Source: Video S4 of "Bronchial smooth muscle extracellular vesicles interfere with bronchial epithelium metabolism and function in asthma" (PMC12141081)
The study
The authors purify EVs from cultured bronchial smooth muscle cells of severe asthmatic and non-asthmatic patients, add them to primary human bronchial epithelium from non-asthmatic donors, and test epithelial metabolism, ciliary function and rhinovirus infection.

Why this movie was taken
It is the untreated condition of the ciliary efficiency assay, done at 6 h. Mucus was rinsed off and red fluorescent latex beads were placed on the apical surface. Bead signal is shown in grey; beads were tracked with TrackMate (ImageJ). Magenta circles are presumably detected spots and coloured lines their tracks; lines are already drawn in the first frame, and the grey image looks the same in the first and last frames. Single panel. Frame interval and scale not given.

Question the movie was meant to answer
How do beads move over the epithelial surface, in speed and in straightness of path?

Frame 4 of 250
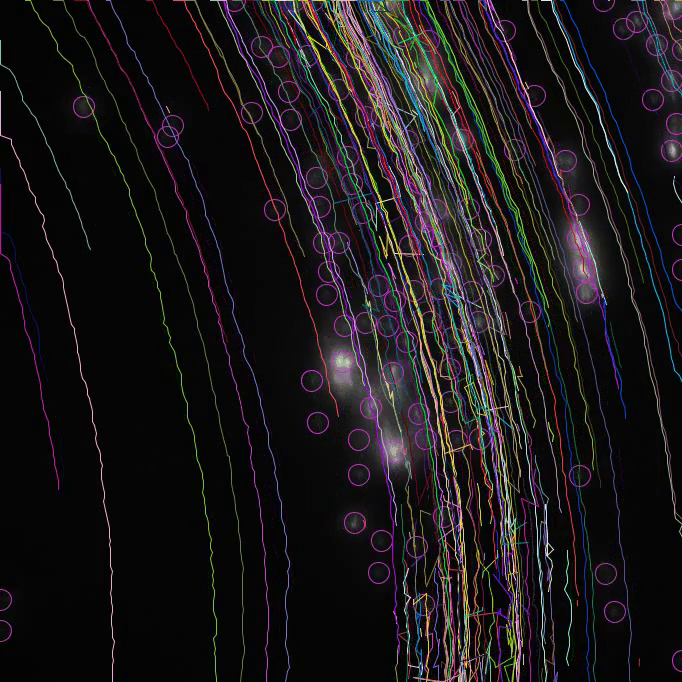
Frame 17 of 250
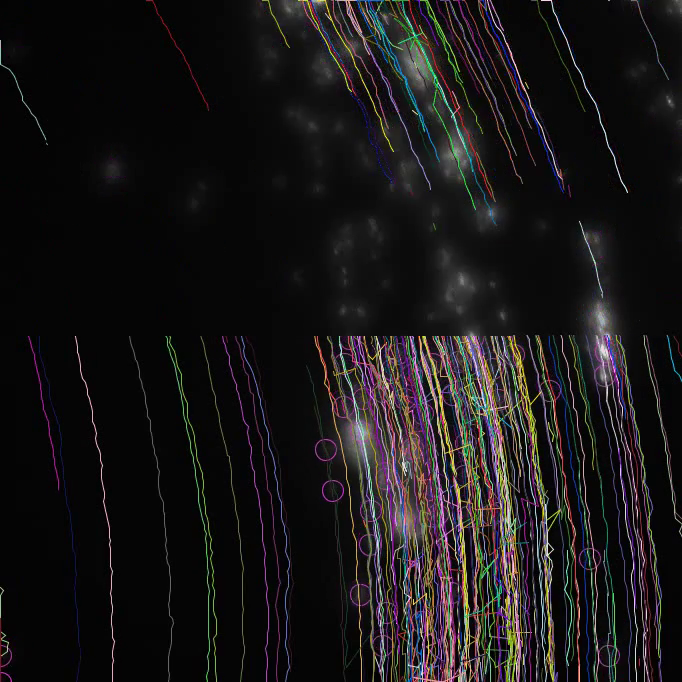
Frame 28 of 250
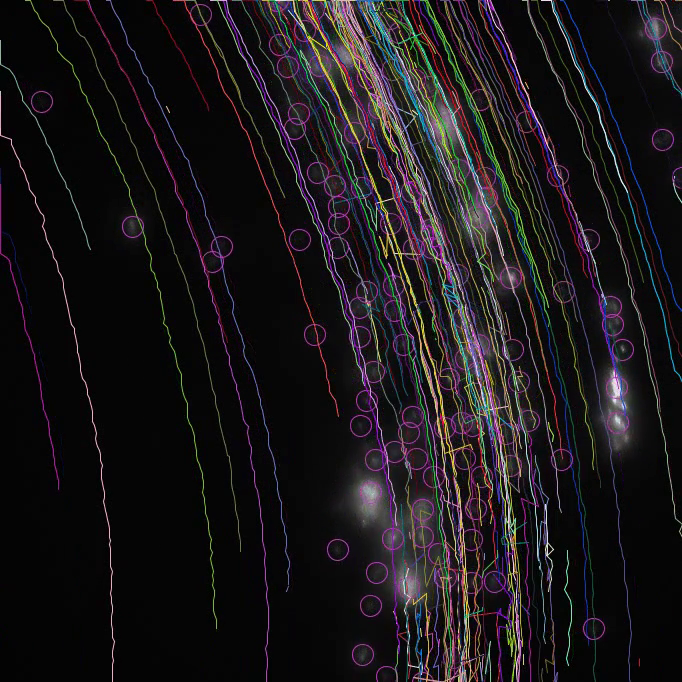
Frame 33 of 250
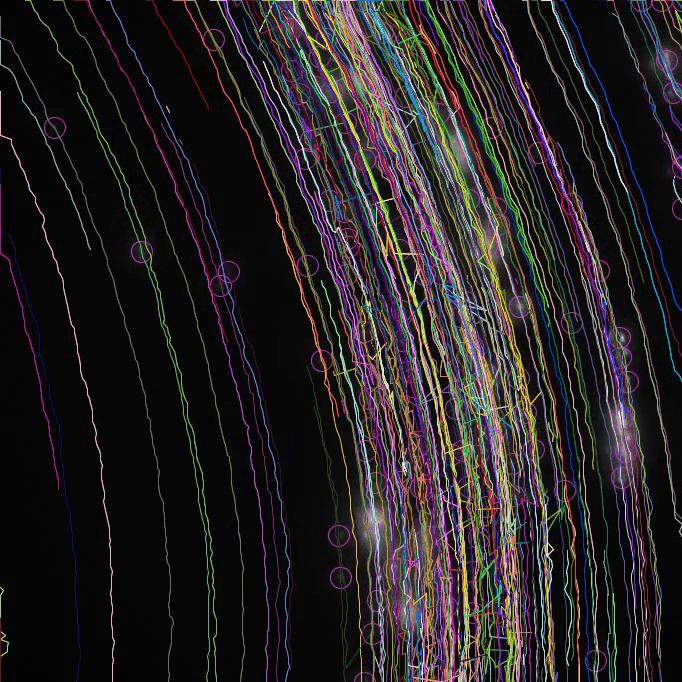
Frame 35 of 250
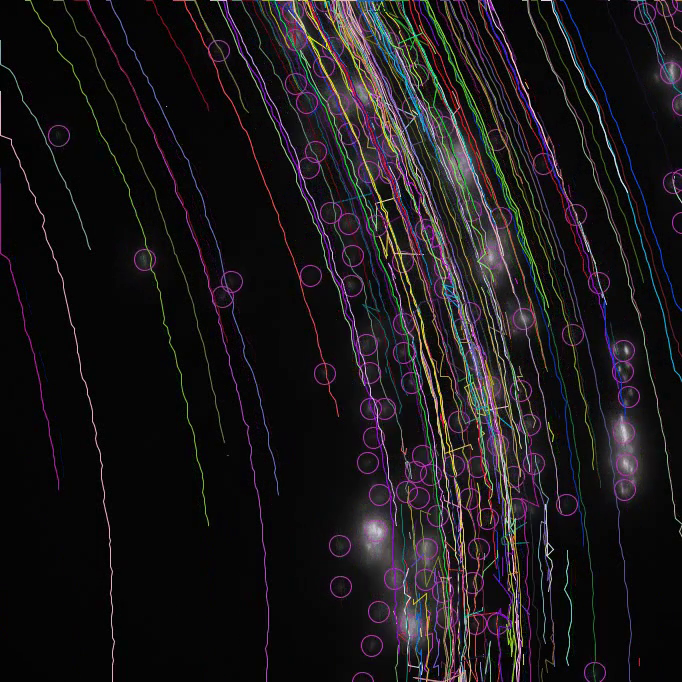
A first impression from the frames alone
The apical fluid turns almost like a solid disc, and the view samples only a small sector of one turn. Seen: bead speed rises smoothly outward, with the innermost beads about 30% slower than the fastest outer ones. Paths nest, and the close inner pair rotates as it travels (frames 1-107) by roughly the angle the flow turns, with little change in spacing. Inference: the speed gradient and the bend per transit both give a rough angular rate near 0.003 radian per frame. One turn would then take about 2000 frames, and the recording covers about one eighth of a turn. Known: washed airway cultures can show swirls with circularly aligned cilia. What is unexplained is why a washed, supposedly watery layer has so little shear. Possible reasons are a beat field whose drive grows with radius, or a thin transparent residual mucus gel that turns as one piece.

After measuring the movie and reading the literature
Fluid over airway cells turns almost rigidly
In one movie, beads on a rinsed airway cell layer move nearly as if carried on a slowly turning disc, which fits the already described large ciliary swirl, and the layer shears measurably rather than turning as a true solid.

Cultured airway epithelium moves fluid by beating cilia, and in a round insert that fluid often circles. The first reader proposed that the beads here ride a layer turning almost like a solid disc, of which the view samples a sector.

What is missing comes first. The centre, the cilia and the insert edge are not in view, there is no dead-cilia or mucolytic control, and the only other well-tracked bead movie does not show the pattern. The cause is therefore inferred.

What is seen: I linked the drawn spot rings into 163 tracks; the rings sit on the grey beads. Speed rises smoothly from 4.5 px/frame at the left to 6.2 at the right. Local rotation is 0.0036 rad/frame. Measured separately, path bending gives 0.0040 and the speed gradient 0.0032. A simulated rigid disc sampled on the same tracks made the two agree within 0.00004, so the measured gap is real. Pairs lying across the stream turn more slowly than pairs along it, and rotation varies from 0.0033 to 0.0039 between halves of the view. The layer turns mostly as one, with strain about a fifth of rotation. A single-centre fit gives speed ~ r^0.77, but the centre moves by hundreds of pixels between models.

Other movies: in mmc6, strain is 4.4 times rotation (95% 3-10); mmc7 was too sparsely tracked. So 0 of 2 repeat it. mmc6 probably had EVs and may be another culture, so it shows only that a layer in this assay can shear; it does not settle what this layer is made of. Rinsing used PBS only, and nothing opened measures leftover mucus.

The source paper gives mean speed and straightness only, in Figure 5 and Figure S7. The supposed puzzle is already answered in print: Khelloufi and colleagues describe circular cilia order up to the whole chamber, drive rising with radius, mucus at constant angular velocity, and circular bead motion on washed cultures. A 2016 model states that mucus-hurricane speed is about linear with radius. Matsui 1998 could not be opened.

What remains is a mildly sublinear profile in one rinsed view, with no scale or frame rate. That is too little to call new. A side point, inferred and untested: curved but orderly paths lower a straightness index.

Verdict: the motion is real and well measured in one movie, and most likely a known ciliary swirl (about 70%), with an irregular large-scale flow as the main rival (about 22%).

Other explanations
1. A local piece of a large irregular cilia-driven flow, without a true disc: about 22%. For: mmc6 strain exceeds rotation 4.4-fold; fitted centre model-dependent. Against: a single centre with r^0.77 fits to 0.2 px/frame.
2. Leftover bulk swirl from pipetting, or convection: about 5%. Against: 3% slowing over 250 frames; no brightness-speed relation (brightness is only a rough depth proxy). No dead-cilia control.
3. Stage or camera rotation, or tracking artefact: under 3%. Against: rigid camera rotation would give no strain, and the simulated rigid case gives none; jitter 0.2 px; rings sit on grey beads.
Separate question, material of the layer (can coexist with the swirl): a thin residual mucus gel contributes, about 25%. For: PBS rinses only. Against: a strictly rigid gel is excluded by the measured shear. A soft gel cannot be told from water here.

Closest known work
Nearest: PMC5799192 (Khelloufi 2018, opened). Same: human bronchial cultures; swirls from 10 um to the whole chamber; mucus at constant angular velocity 'like a rigid body', not radially sheared; drive rising with radius; washed cultures (DTT plus PBS) with circular bead motion. Differs: in the passages read, constant angular velocity is given for mucus, with no radial profile for beads on washed cultures (its Fig. S3 was not seen).
PMC4975472 (2016 model, opened): mucus-hurricane velocity approximately linear with distance from centre; mucus, not rinsed.
PMC7242329 (2020, opened): its model predicts only small recirculations under a watery layer, and cilia disorder was seen three days after washing; this movie follows rinsing more closely.
Matsui 1998 (PMC509095): could not be opened.
Left as new: only a mildly sublinear profile in one rinsed view.

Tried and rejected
Strict rigid rotation: rejected by the bend-gradient gap, pair rotation depending on orientation, and the simulated rigid control. Free vortex, constant-speed curved flow, uniform flow: rejected by misfit. Speed depending on bead brightness: none found. Stage jitter as cause: not seen, 1 of 249 steps above 1 px. Repeat in mmc6: came out against. mmc7: tracking too sparse. Missing overlay bands (frames 17, 102) are rendering faults, bridged in linking.

